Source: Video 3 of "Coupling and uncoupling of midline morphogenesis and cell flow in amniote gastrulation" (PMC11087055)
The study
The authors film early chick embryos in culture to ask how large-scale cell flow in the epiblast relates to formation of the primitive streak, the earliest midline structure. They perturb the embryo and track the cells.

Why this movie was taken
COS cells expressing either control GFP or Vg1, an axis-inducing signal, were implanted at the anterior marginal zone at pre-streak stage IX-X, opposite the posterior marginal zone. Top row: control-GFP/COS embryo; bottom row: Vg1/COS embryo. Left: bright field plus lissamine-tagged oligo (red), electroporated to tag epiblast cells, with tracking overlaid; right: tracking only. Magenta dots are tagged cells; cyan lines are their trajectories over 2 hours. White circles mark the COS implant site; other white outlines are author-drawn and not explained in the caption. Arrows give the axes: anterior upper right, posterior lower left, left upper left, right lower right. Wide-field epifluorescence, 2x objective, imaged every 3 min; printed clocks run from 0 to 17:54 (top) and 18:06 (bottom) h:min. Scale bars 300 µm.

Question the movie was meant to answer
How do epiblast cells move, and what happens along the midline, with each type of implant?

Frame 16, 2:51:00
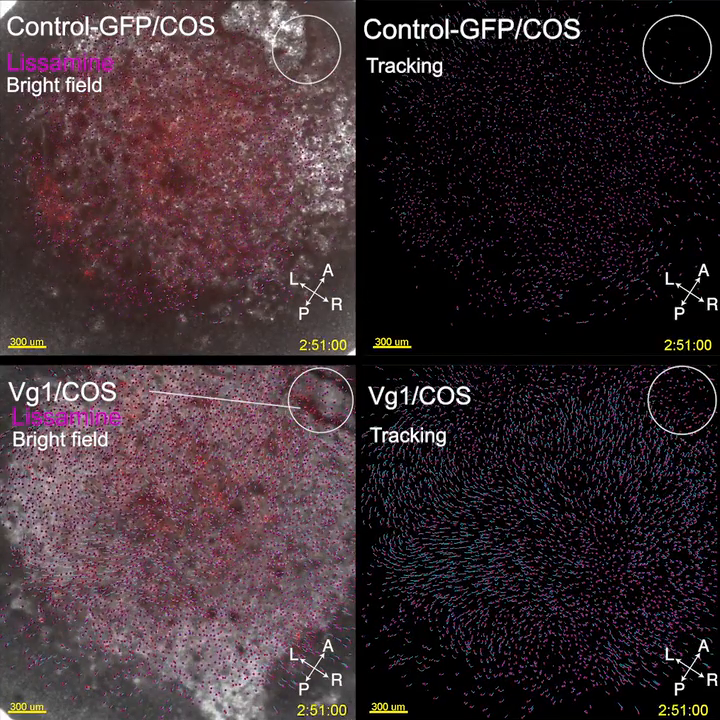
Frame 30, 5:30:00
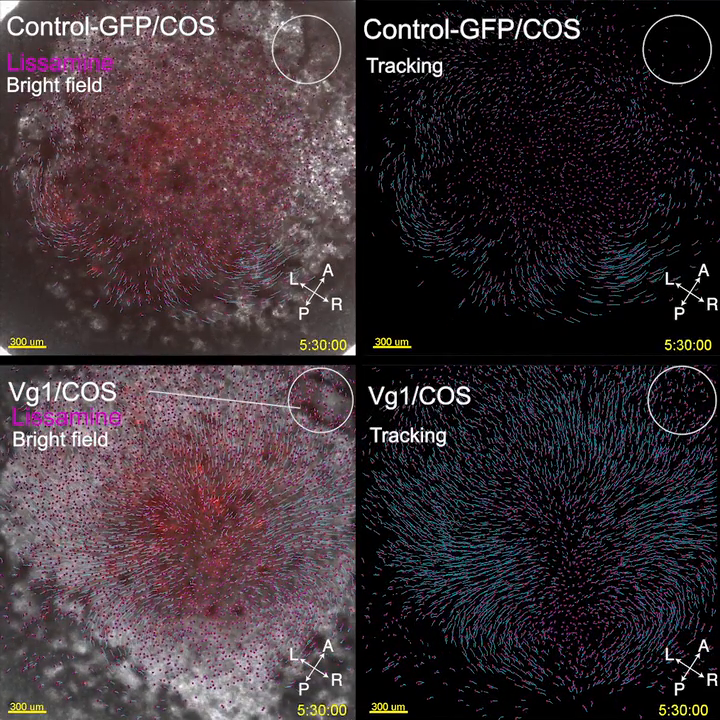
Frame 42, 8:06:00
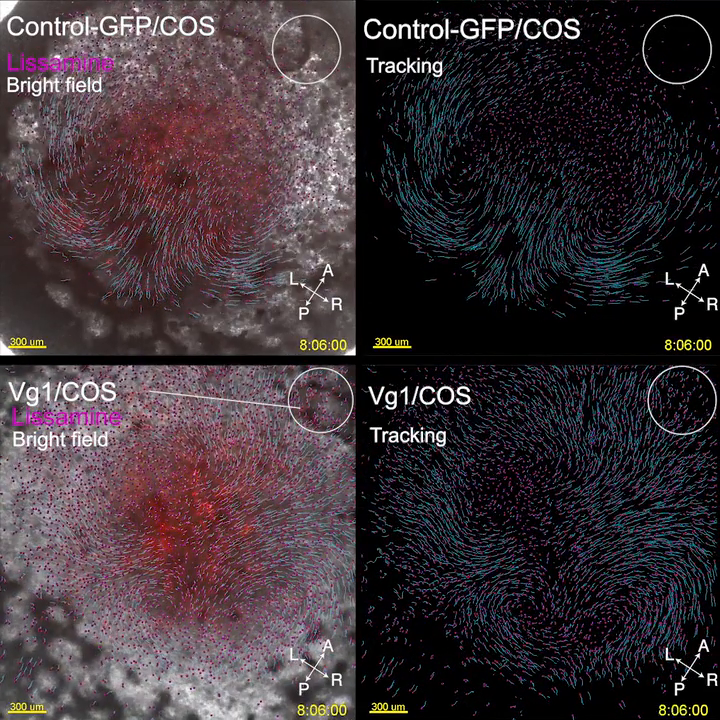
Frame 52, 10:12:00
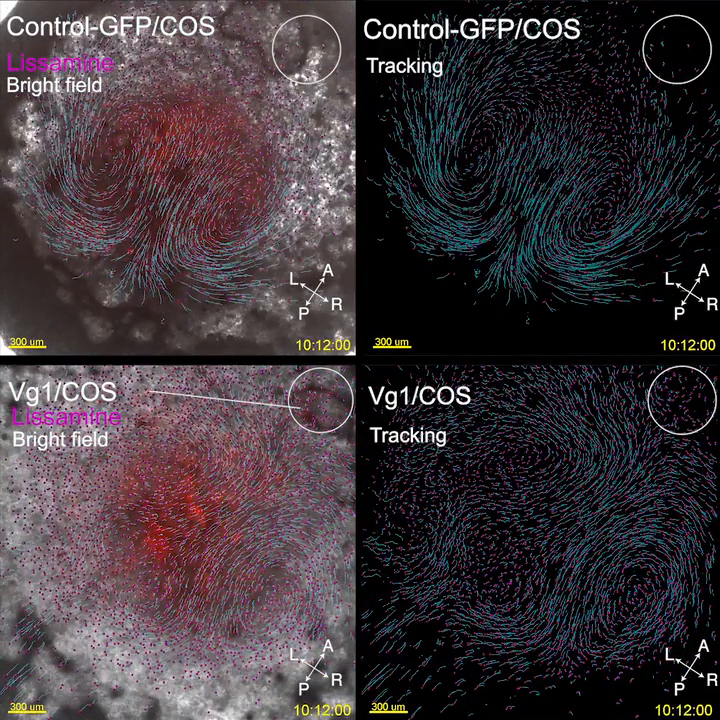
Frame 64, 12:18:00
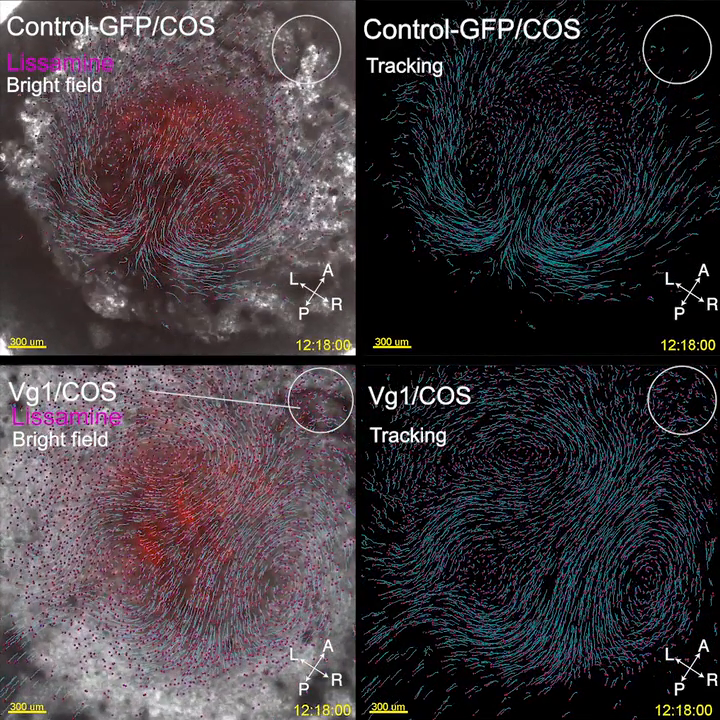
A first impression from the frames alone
Reversed flow shows first on the flank far from the Vg1 implant. In the frames, right and posterior flank cells curve anteriorly by about 5:30 and form a large swirl by about 8:06 to 9:09, while cells at the implant have short tracks and the left-anterior whorl is not yet closed. A local Vg1 source would most simply be expected to move its neighbours first. From other work cited in the notes, gene responses to such grafts were seen by 9 h but not 6 h. By inference, the sheet may pass a small, unresolved pull near the implant to distant, less constrained tissue, with the implant region acting as a slow stagnation zone. Alternatively, the early curvature may belong to the general inward gathering and the reversal proper may start later.

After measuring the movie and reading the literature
Right swirl precedes left after a Vg1 graft
In one chick embryo given a second axis-inducing graft, the reversed swirl on the right flank starts about five hours before the one on the left, but the whole disc, including tissue in front of the graft, was already streaming inward, so the order does not show that the graft acts first at a distance.

Replicates and force measurements are missing: this movie holds one untreated Vg1 embryo, so the order of events can be timed but its cause cannot be tested.

A graft of Vg1-secreting cells opposite the normal streak site induces a second axis with reversed whorls. The first reader saw the right-flank whorl form before anything near the graft and inferred a pull acting first at a distance.

Seen (1 of 1 untreated Vg1 embryo): the right whorl leads. Flow along the rim toward the graft starts at 4.3 h on the right and 9.6 h on the left, although the left-anterior whorl is closer to the graft. Control right-flank flow has the opposite sign. On the right, reversed rim flow begins 80-120° from the graft at 3.8 h and reaches the nearest sector at 8.0 h, and cells within 280 um are slow and late. These results favour the reader.

Against the far-first rule: on the left the order is reversed, near sectors at 6.7 h and farther ones at 9.6 h. Tissue 0.3-0.8 mm in front of the graft streams away from it from 2.0 h, before either whorl, and the matching control tissue is almost still. That streaming is not a private effect of the graft: seven of nine rim sectors move inward by 2.7 h. It weakens the claim that nothing near the graft moves first, but does not show that the graft's neighbours lead. No strong reversed vorticity or contraction was found beside the graft beforehand.

The pattern needs no Vg1. In the Video 3 control, right rim flow starts at mid-flank at 3.0 h and reaches the streak neighbourhood at 8.0 h; right precedes left in 2 of 2 controls. The simplest account is general gathering, then return flow starting at mid-flank, with a right-side lead. The group later published right-dominant flow. Shared mounting and unequal arcs are not excluded.

The aphidicolin Vg1 embryo does not confirm the order: my tracking there is close to its noise level, the far-to-near order is absent, and published streamlines show the left spiral closing no later than the right.

The paper states the convergence and later override and plots the right-before-left order hourly without discussing it. Figs 4 and 5 add no onset order. The observation is thus real but already plotted, in one embryo; the distant-pull reading is not supported, though not excluded. Rotated mounting, offset grafts and replicate untreated embryos would decide.

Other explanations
1. First reader: an unresolved pull at the implant moves distant, freer tissue first (about 15%). For: far-to-near onset of reversed rim flow on the right, 3.8 to 8.0 h; slow cells within 280 um; long-range tension known in quail (PMC11424473). Against: near-to-far on the left; front of implant streaming from 2.0 h; same mid-flank-first pattern in the Video 3 control right flank. Tension was not measured.
2. Early curvature is only general gathering (about 20% as the whole story, likely part of it). For: inward motion precedes rotation in most sectors. Against: rim flow grows from 9 to 28 um/h and is opposite in sign to control.
3. Unequal arcs between the two axes (about 15% as contributor). The drawn outlines suggest a longer right arc in the Vg1 embryo; my reading by eye, and right also leads in controls.
4. Mounting or imaging bias (about 20% as contributor). Right lies at the right of the frame in all four embryos; not excluded.
5. Trail display artefact (below 5%): dot displacements and the authors' PIV agree on order in Video 3.

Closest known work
Nearest: PMC11831138 (opened by keyword), same group, 2025: chick polonaise flow becomes right-dominant after about 6 h and stays so under mitotic arrest. Same: right side ahead. Differs: no Vg1 graft analysed; area and speed dominance, not onset. Left as new: only onset times by sector around a graft, in one embryo.
PMC11087055 (source, opened): plots the same embryo hourly without discussing onset order.
PMC11424473 (opened by keyword), quail: local contractility with tension as a fast long-range inhibitor. Closest to the proposed mechanism; no Vg1-graft timing in the passages read.
PMC9188750: anterior Vg1 pellets induce a streak; gene expression only in passages read. PMC9691481: Vg1/FGF induction; no flow timing found. PMC10699781, PMC12137940: flow models; no Vg1-graft onset found. All opened by keyword.

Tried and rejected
The first dot tracker failed and was replaced. Speed- or vorticity-onset against plain distance gave no clean trend: median vorticity onset 6.2 h at 600-900 um, 9.8 h at 1500-1800, 5.4 h at 1800-2100, and 14.6 h within 300 um. My earlier wording that the front of the graft moves first was too strong: onset by sector shows most of the rim gathering at the same time and reversed rim flow on the right reaching the graft last. My earlier count of right-first in 2 of 2 Vg1 embryos is cut to 1 clear of 2. Late times in controls and most of Vg1+aphidicolin have low match rates. The cited gene timing (by 9 h, not 6 h) and the delay from grafting to clock 0 were not found.

